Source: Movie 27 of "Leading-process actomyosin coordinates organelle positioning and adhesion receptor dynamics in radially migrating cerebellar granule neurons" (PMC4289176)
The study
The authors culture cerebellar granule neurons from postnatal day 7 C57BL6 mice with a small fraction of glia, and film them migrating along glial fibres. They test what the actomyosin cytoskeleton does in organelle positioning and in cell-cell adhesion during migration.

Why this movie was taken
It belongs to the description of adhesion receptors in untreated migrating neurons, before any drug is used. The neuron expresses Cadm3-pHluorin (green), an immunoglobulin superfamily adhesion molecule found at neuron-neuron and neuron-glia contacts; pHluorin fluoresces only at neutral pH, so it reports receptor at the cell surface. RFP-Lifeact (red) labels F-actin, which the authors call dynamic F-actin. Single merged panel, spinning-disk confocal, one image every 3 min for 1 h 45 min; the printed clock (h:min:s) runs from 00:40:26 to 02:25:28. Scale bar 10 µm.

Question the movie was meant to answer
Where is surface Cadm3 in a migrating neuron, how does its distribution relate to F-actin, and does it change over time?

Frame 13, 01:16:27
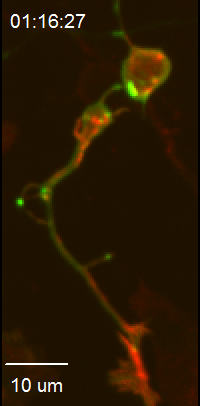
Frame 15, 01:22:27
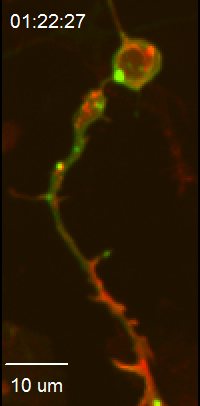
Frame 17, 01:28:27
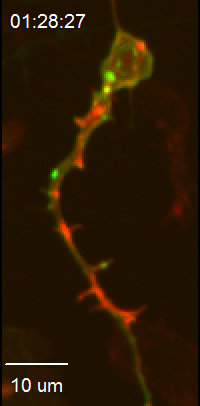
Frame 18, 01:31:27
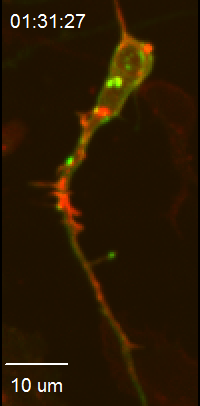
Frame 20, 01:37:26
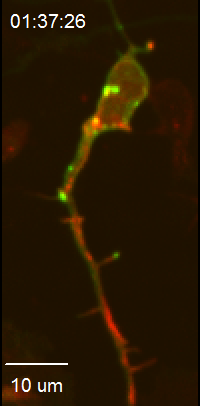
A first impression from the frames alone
One Cadm3 plaque forms at the soma's front during neck separation and ends behind the cell on a tether. Seen: junctional Cadm3 grows into a plaque at frames 11-13, as the neck pulls away. It splits or bends into adjoining parts (17-18, 22-25), then lies toward the soma's rear and slips into the base of the trailing process (29). There it stretches into a rod (30-31) and compacts into a Lifeact-poor ball on a lengthening thread (33-36). The soma has in effect moved past its own largest adhesion-receptor assembly. Known: pHluorin signal reports receptor at neutral pH, so this is mostly surface receptor. Inference: a contact built at the front may stay cohesive for over an hour and be shed rearward by slippage, not disassembled and recycled. The stretching and compaction suggest it bears load. Identity across the split at frame 17 is likely, not proven.

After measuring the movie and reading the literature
Moving neuron slides past its own adhesion patch
In one filmed young neuron, the cell body slides past a bright patch of the adhesion receptor Cadm3 that began at its front, and the patch ends up behind it on a thin thread, as the source paper already reports for this same cell.

Untested first: nothing here tells whether the receptors in the patch are the same molecules throughout, whether all are at the surface, what cell they touch, or whether the patch carries load. Those need photoconversion or FRAP of the patch, a low-pH quench, a labelled partner and a force measurement.

A granule neuron pulls its cell body along a leading process in steps. Here a bright Cadm3 patch sits where soma meets neck, enlarges at frames 10-12, and remains the dominant green object nearby in 27 of 27 frames, the next having under half its area. It goes from about 6.5 µm ahead of the soma's rear edge at frame 12 to about 4.8 µm behind it at frame 36. This relative measure is immune to stage drift. The rear edge advances about 18 µm while the patch shifts about 7 µm, so it lags rather than being shown to be anchored. A smaller spot in the same cell also falls back to the soma's rear edge.

Details against the first reading: enlargement begins before the neck thins and a neighbouring spot may merge; rod-like frames 27 and 30 are separated by shorter shapes, so stretching is not a sign of load; green is saturated; Lifeact is clearly low only in frame 36.

The whole passage was counted in 1 cell. Partial passages occur in 2 of 3 scorable other cells: Movie 21 (JAM-C, front to rear edge) and Movie 25 (Cadm3, mid-soma to rear, then dividing along the trailing process). Movie 29 goes against: its rear JAM-C plaque moves 8.4 µm forward with the soma. Front plaques can also move forward, as in Movie 21. Being left behind is therefore one fate among several.

The best account is that this soma moves past a persistent contact site. The authors say so in abstract, Results and Discussion, and plot this exact cell in Figure 8J-L, where the trailing-process share of Cadm3 rises late.

The extension to a retained, unrecycled contact is only half supported: the site persists, but published FRAP shows Cadm3 recovering with a half-time near 4 s in the leading process, so molecules probably exchange. The nearest other paper opened found adhesion proteins largely absent from the rear in SVZa neurons, a different cell type.

Verdict: a real, clear example of a result already reported and plotted from the same cell; only the patch's shape history is additional.

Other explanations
1. Front plaque disassembles and an independent rear plaque forms: about 5%. For: 3-min sampling; two lobes at 16-18. Against: large object in 27 of 27 frames with small steps.
2. Intracellular neutral compartment left in the trailing process: about 6%. For: lies within the soma outline in projection at 18-27, no quench. Against: edge position at 12-16 and lag behind the soma.
3. Projection, focus or drift artefact: about 1% for the soma-relative result. Z-stacks 10 µm deep; relative position is drift-immune. Absolute displacement stays uncertain because landmarks disagreed.
4. Contact rigidly fixed to the substrate (a variant of the main reading): not favoured, as the plaque shifts 6.7 µm, but drift could account for part.

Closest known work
PMC4289176 (source, opened): same cell, same conclusion; left as new is only a shape history of one plaque. PMC3062553 (Shieh 2011, opened at matching passages): in SVZa neurons adhesion proteins are largely absent from the rear and colocalise with clathrin in the dilation, and dynamin inhibition shifts them rearward; same topic, different neuron, fixed staining, rear adhesion as a perturbed state. PMC8610420 (seen only in search results, not opened): stationary front-forming integrin adhesions in migrating fly follicle cells; a lead only.

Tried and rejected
Drift correction from background landmarks: they disagreed, the left-hand body shifted 0-12 px and may be a live cell, and the lower-left window contained the scale bar. The trailing bud could be tracked only for frames 31-36. Integrated green as a test of receptor conservation: saturated. Soma centroid: contaminated by the neck, so the rear edge was used. Movie 29 as a tether repeat: withdrawn after tracking showed its plaque moving with the soma. The automatic soma mask in Movie 29 included plaque and process, so its gap was not measured. Movie 28: same cell, not a repeat.

